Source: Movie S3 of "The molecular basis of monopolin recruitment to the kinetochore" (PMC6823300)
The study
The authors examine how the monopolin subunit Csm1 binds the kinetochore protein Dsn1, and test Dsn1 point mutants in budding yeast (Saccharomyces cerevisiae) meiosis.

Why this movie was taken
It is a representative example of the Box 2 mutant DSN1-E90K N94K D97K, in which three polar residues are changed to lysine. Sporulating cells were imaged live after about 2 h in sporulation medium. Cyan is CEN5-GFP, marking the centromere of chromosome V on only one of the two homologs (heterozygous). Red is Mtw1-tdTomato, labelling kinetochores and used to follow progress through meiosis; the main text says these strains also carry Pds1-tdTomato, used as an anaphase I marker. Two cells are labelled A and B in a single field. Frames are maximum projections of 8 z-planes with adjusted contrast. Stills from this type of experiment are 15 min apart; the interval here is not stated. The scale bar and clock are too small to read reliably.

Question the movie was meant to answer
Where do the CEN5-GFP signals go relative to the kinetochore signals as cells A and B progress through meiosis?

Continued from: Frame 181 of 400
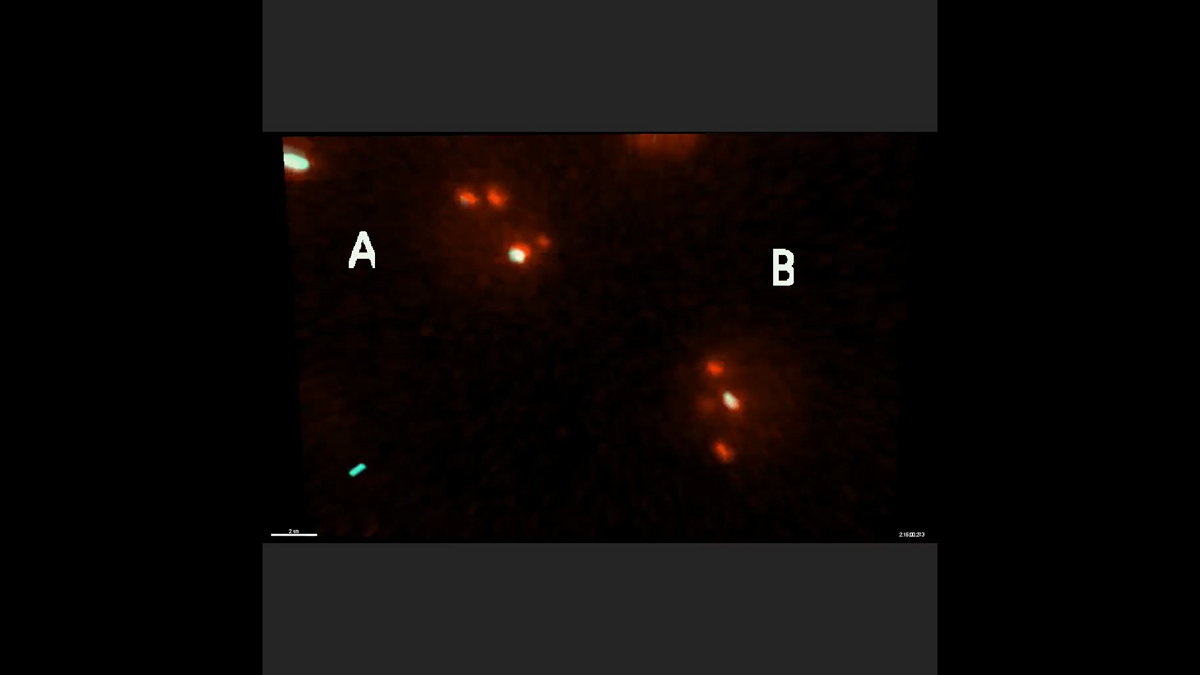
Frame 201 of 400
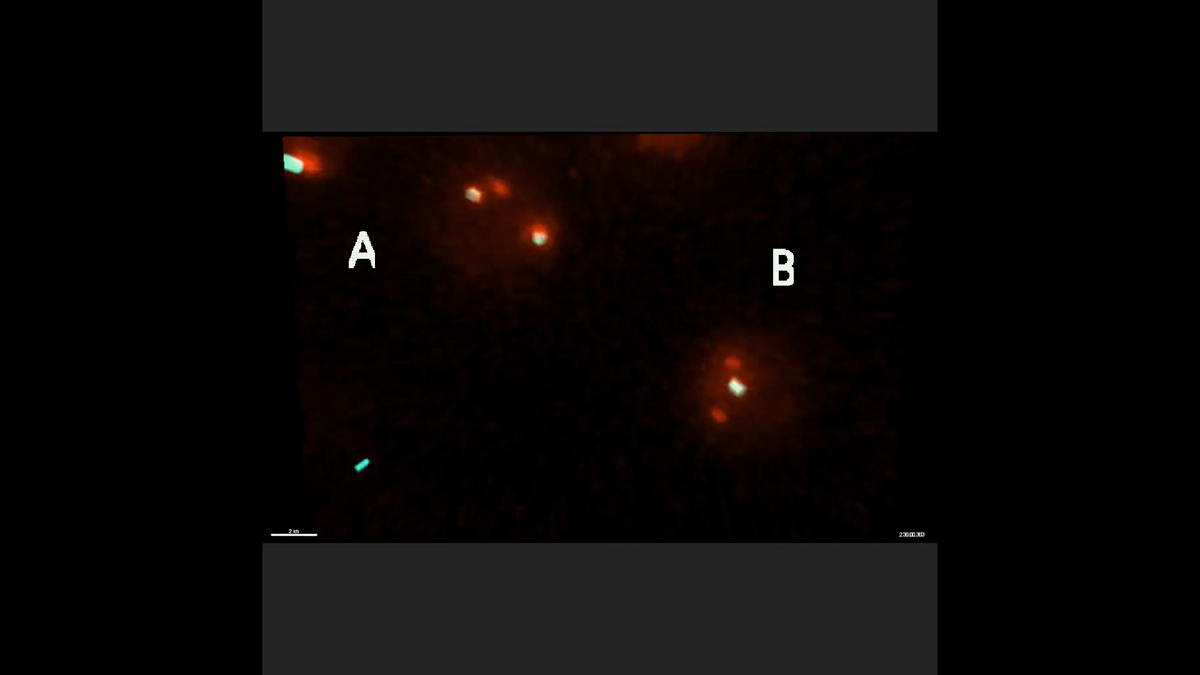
Cell A's tagged sister centromeres are now clearly in separate meiotic products. CEN5-GFP is bright on one mass of the far pair, where there was only a faint speck 15 min ago, and it persists on the near mass. That recovery supports depth as the reason for the earlier dimness, and strengthens the reading that A's sisters stayed together in meiosis I and separated in meiosis II despite the Dsn1 lysines. The weak untagged mass beside the near one is no longer distinct; the two nuclei probably overlap in projection, or it has sunk out of depth.

The tagged masses in A remain about 3.4 µm apart, so its drawing together may be levelling off. B is still compacting: its outer Mtw1 masses come about a third closer, to roughly 2.4 µm, which fits tetrad packing, although tilt could add to it. B's faint fourth focus has gone and only one CEN5 focus shows, so its second tagged sister remains unplaced, either overlapping or out of depth. B's outer Mtw1 masses are also dimmer, perhaps from bleaching or depth.

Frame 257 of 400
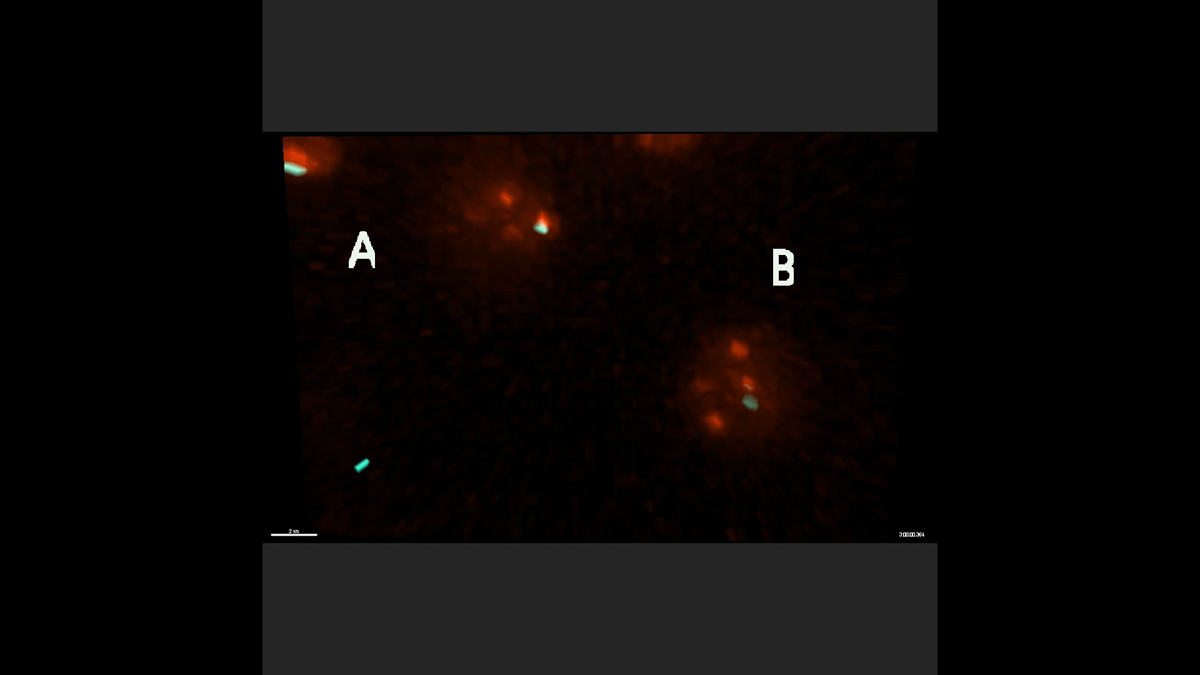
Both cells are holding four post-meiotic products that shift within the developing tetrad rather than dividing again. Over two 15 min steps, A's bright untagged mass comes from about 2.8 to 2 µm of the CEN5-bearing one, and two weak Mtw1 patches complete a four-product cluster, as expected for nuclei packing into spores. A's other CEN5-GFP dot disappears as Mtw1 on that side fades to a patch, so this tagged product has probably sunk out of depth. The separate sisters seen earlier still stand.

B's outer masses instead separate from about 2.4 to 3.4 µm, so its earlier shortening was probably at least partly tilt rather than steady packing. B's weak fourth focus has returned. CEN5-GFP lies beside the middle Mtw1 mass, which carries a faint pale streak; this might be the other sister, but it is too weak to assign. CEN5 is offset in the same direction in A, so drift between channels may contribute, and centromere detachment needn't be invoked.

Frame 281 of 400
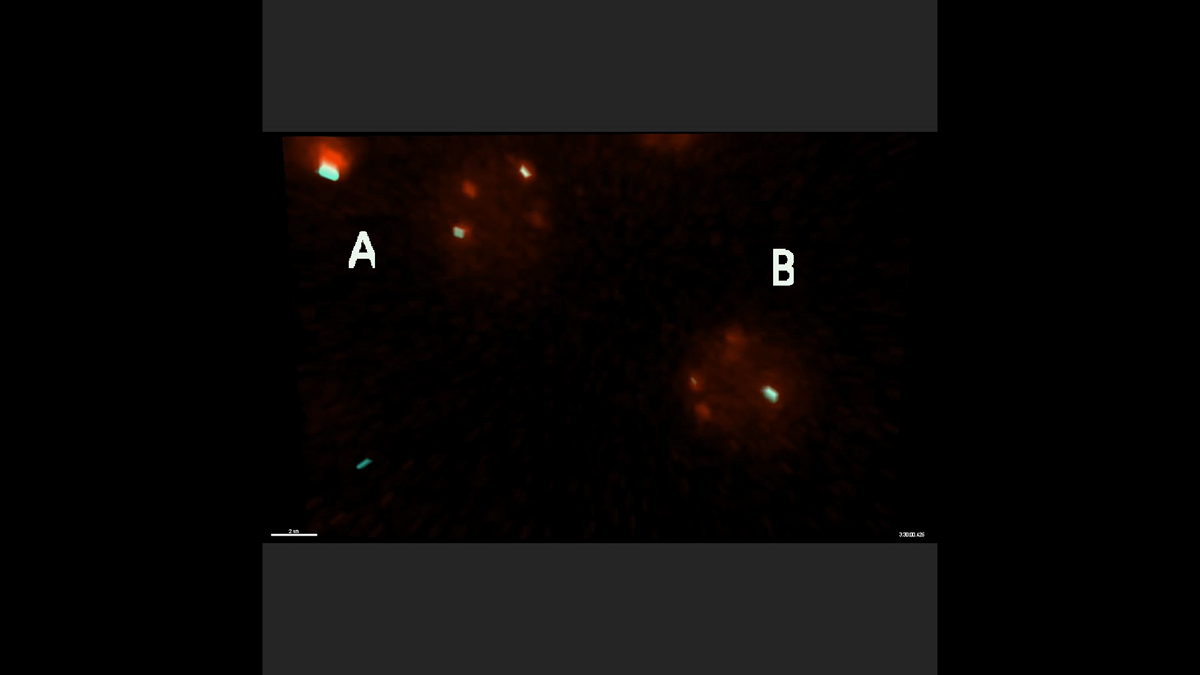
Both cells still hold four post-meiotic products, and A now gives its clearest tetrad readout: two of its four Mtw1 masses carry CEN5-GFP, about 4 µm apart, and two do not. The second tagged centromere had been undetectable for three time points, from 2:45 to 3:15, so its return fits a nucleus moving back into the imaged depth. This 2:2 pattern, after both sisters shared one mass in meiosis I, reinforces co-segregation followed by equational separation despite the Dsn1 lysines.

A's products now form an open quadrilateral, so their earlier clustering was probably largely tilt or rotation rather than steady packing. Nuclei repositioning within the ascus could also contribute.

B's strongly tagged product has moved from the centre to one side, and CEN5-GFP now overlaps its Mtw1, which argues against centromere detachment. A small pale streak lies on the Mtw1 mass across the cell, perhaps the second sister; if so, the earlier streak beside the main dot probably wasn't. It remains too faint to assign.

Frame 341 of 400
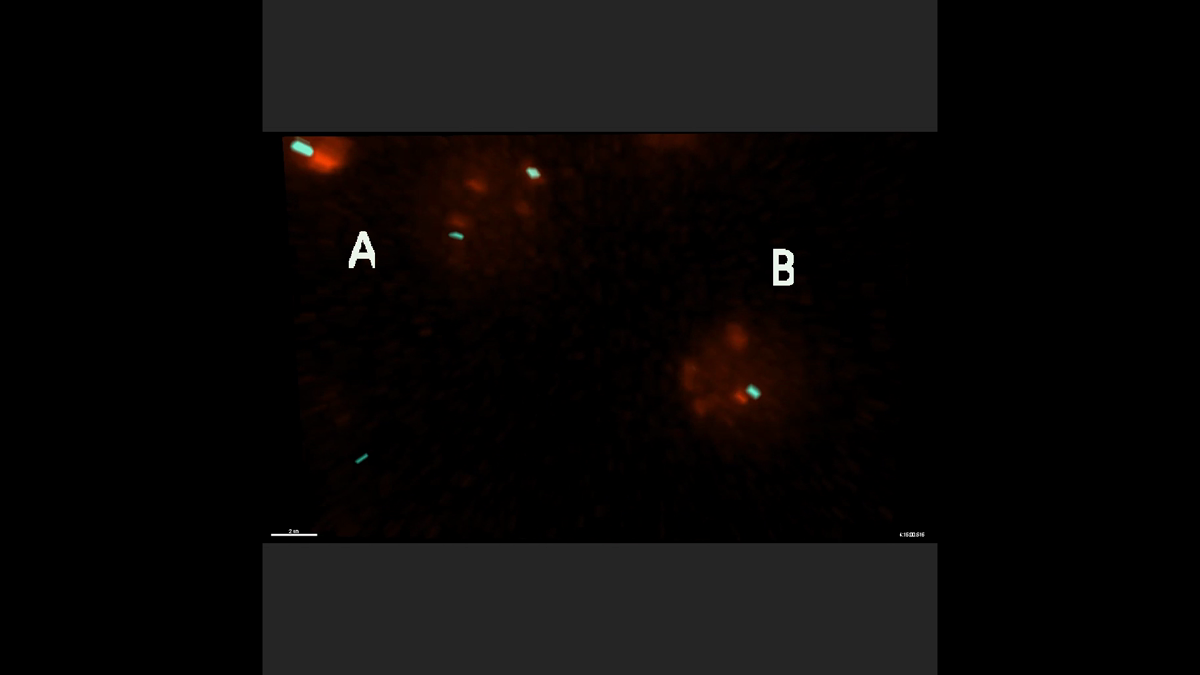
Both cells have finished their divisions, and their four products go on shifting within the developing tetrad without segregating again over three 15 min steps. A's tagged sisters are still in separate products: both CEN5-GFP dots return about 4 µm apart among four Mtw1 masses. At the first step A had lost both dots, apart from a pale streak on one mass, while its Mtw1 remained, and one had returned by the second. A neighbouring cell lost its strong CEN5 signal at the same moment, but B's main dot stayed bright, so a local change in depth is more likely than loss of the centromeres or a failed exposure of the whole field.

B's second tagged sister showed most clearly at that first step, as a small CEN5-GFP dot on the Mtw1 mass across the cell, before fading again. This supports reading the earlier streak there as that sister, and it agrees with B's clear anaphase II result.

Some CEN5 dots now sit about 0.6 µm from their Mtw1 masses, in different directions in A and B. Uniform channel drift alone fits poorly; nuclear movement between exposures is possible, and detachment isn't established.

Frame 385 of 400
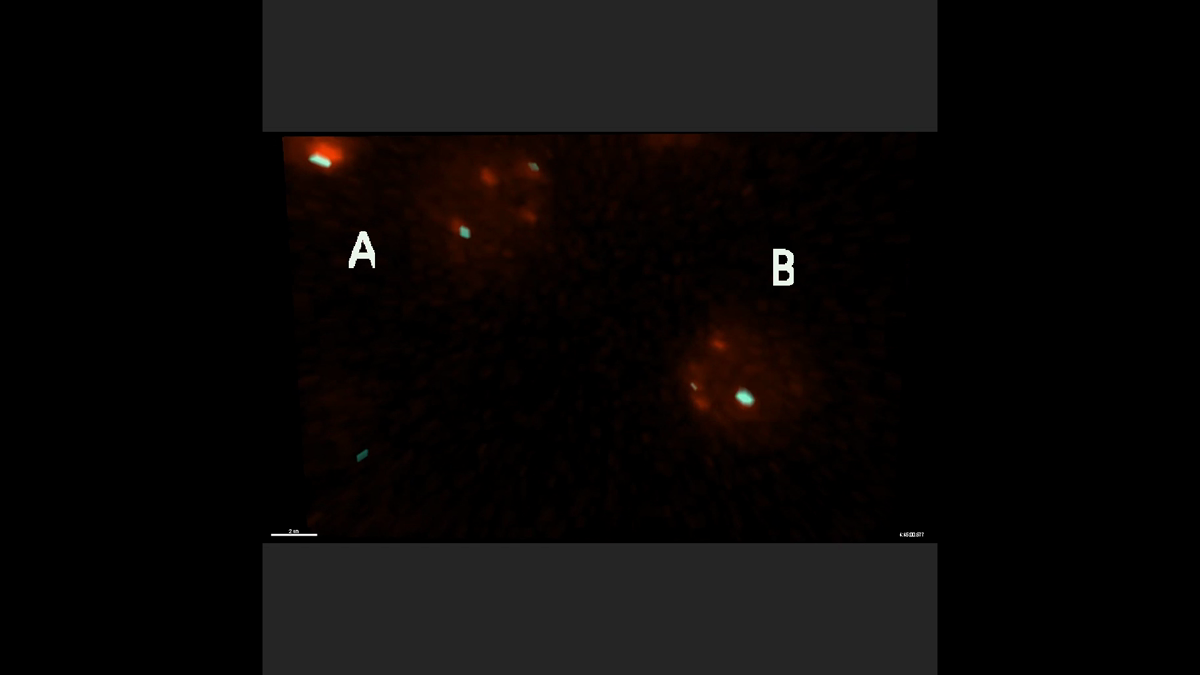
Both cells have stopped segregating chromosomes. In the last half hour, their four products hold a stable pattern of two tagged and two untagged. In A, both CEN5-GFP dots persist at both steps, still about 4 µm apart, while an untagged Mtw1 mass fades and returns, probably through a change in depth.

B's second tagged sister is now firmer: a small CEN5-GFP speck appears at both steps on the side opposite the main dot, 2.3 to 2.8 µm away. It lies between two weak Mtw1 masses, so its exact product is uncertain.

The CEN5–Mtw1 offset disappears in B and closes then partly reopens in A, which argues against lasting centromere detachment. The total displayed tdTomato has fallen by about three quarters in A and by more than half in B since 1:30. Sharing Mtw1 among four products wouldn't lower that total, and Pds1 loss at anaphase would have come earlier. An undivided neighbour has shown no comparable fall, so bleaching alone is an unlikely cause. Probably Mtw1 is being lost from post-meiotic kinetochores, though depth could contribute.

In both cells, the tagged sisters went together in meiosis I and separated in meiosis II, though two cells can't reveal how often this mutant fails.

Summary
In budding yeast meiosis, monopolin joins sister kinetochores so that they travel together at meiosis I. Sisters then attach to opposite poles and separate at meiosis II. Both Dsn1 mutant cells followed this order, timed by the small clock at 15 min steps. At 0:00 each cell held one kinetochore mass with CEN5-GFP on it. A had completed anaphase I chromosome separation by 0:15 and B by 0:30, with CEN5 essentially on one of the two Mtw1 masses. By 1:00 A's tagged sisters had resolved on one meiosis II spindle, inferred because no spindle is labelled, and B's kinetochores formed about four masses. B was in anaphase II by 1:15 and A apparently by 1:30. From 1:45 to 4:45 the four products shifted, probably during spore packaging, without dividing again. CEN5 dots came and went, probably with depth, but A repeatedly showed two tagged and two untagged products. The tdTomato signal fell early, consistent with Pds1 loss. It fell again after the divisions, by about three quarters in A and more than half in B between 1:30 and 4:45. An undivided neighbour showed no such fall, so the late loss is probably Mtw1 leaving post-meiotic kinetochores rather than bleaching alone.

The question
The movie answers clearly for these two cells, but only partly for the mutant. CEN5-GFP goes to one of two Mtw1 masses at anaphase I (frame 21 for A, frame 41 for B), so the sisters co-segregate. The authors' movie legend scores both cells the same way, and their movie of the Box 3 V104D F107D mutant shows the contrasting outcome, with CEN5 dots on both masses at the first division. In meiosis II the sisters go to two of four masses. B shows this directly in frame 101. A shows split sisters within one product in frame 81, an ambiguous three-mass view in frame 121, one clear dot in frame 141, and separate tagged products in frames 161, 201, 281 and 385. B's second dot is weak later. Co-segregation fits working co-orientation, but same-pole segregation by chance is possible, and two cells cannot give a failure rate.

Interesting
1. A entered anaphase I first but anaphase II second: about 75 min between divisions, against 45 min in B, each uncertain by about 15 min. In the authors' movie of the Box 2 alanine mutant (E90A N94A D97A), the two labelled cells take about 60 and 30 min, so A is the slowest of these four. A's sisters lay about 1.1 µm apart at 1:00 and 0.8 µm at 1:15, so A may have paused in metaphase II while correcting attachments. The order is fairly certain, the cause speculative. Faster imaging with labelled spindles, with and without Mad2, in mutant and wild type would test this.

2. CEN5-GFP sometimes sat about 0.6 µm from Mtw1 after meiosis II, then overlapped it again. Similar or larger gaps appear in A at 0:30 (about 0.8 µm) and in the undivided neighbour at 1:15 (about 1.1 µm), so this isn't special to post-meiotic nuclei. Nuclear movement between exposures is the simplest explanation; loosened centromere clustering is possible. Confidence is low; simultaneous two-channel imaging with beads and a second kinetochore marker would distinguish them.

3. A neighbour at the field edge kept one bright tdTomato mass with CEN5 in most frames through 4:45, while A and B finished. It may be delayed or arrested, or its other masses may lie outside the field. Confidence is low; wider fields, a separately coloured Pds1 and wild-type controls would show whether such cells are common.

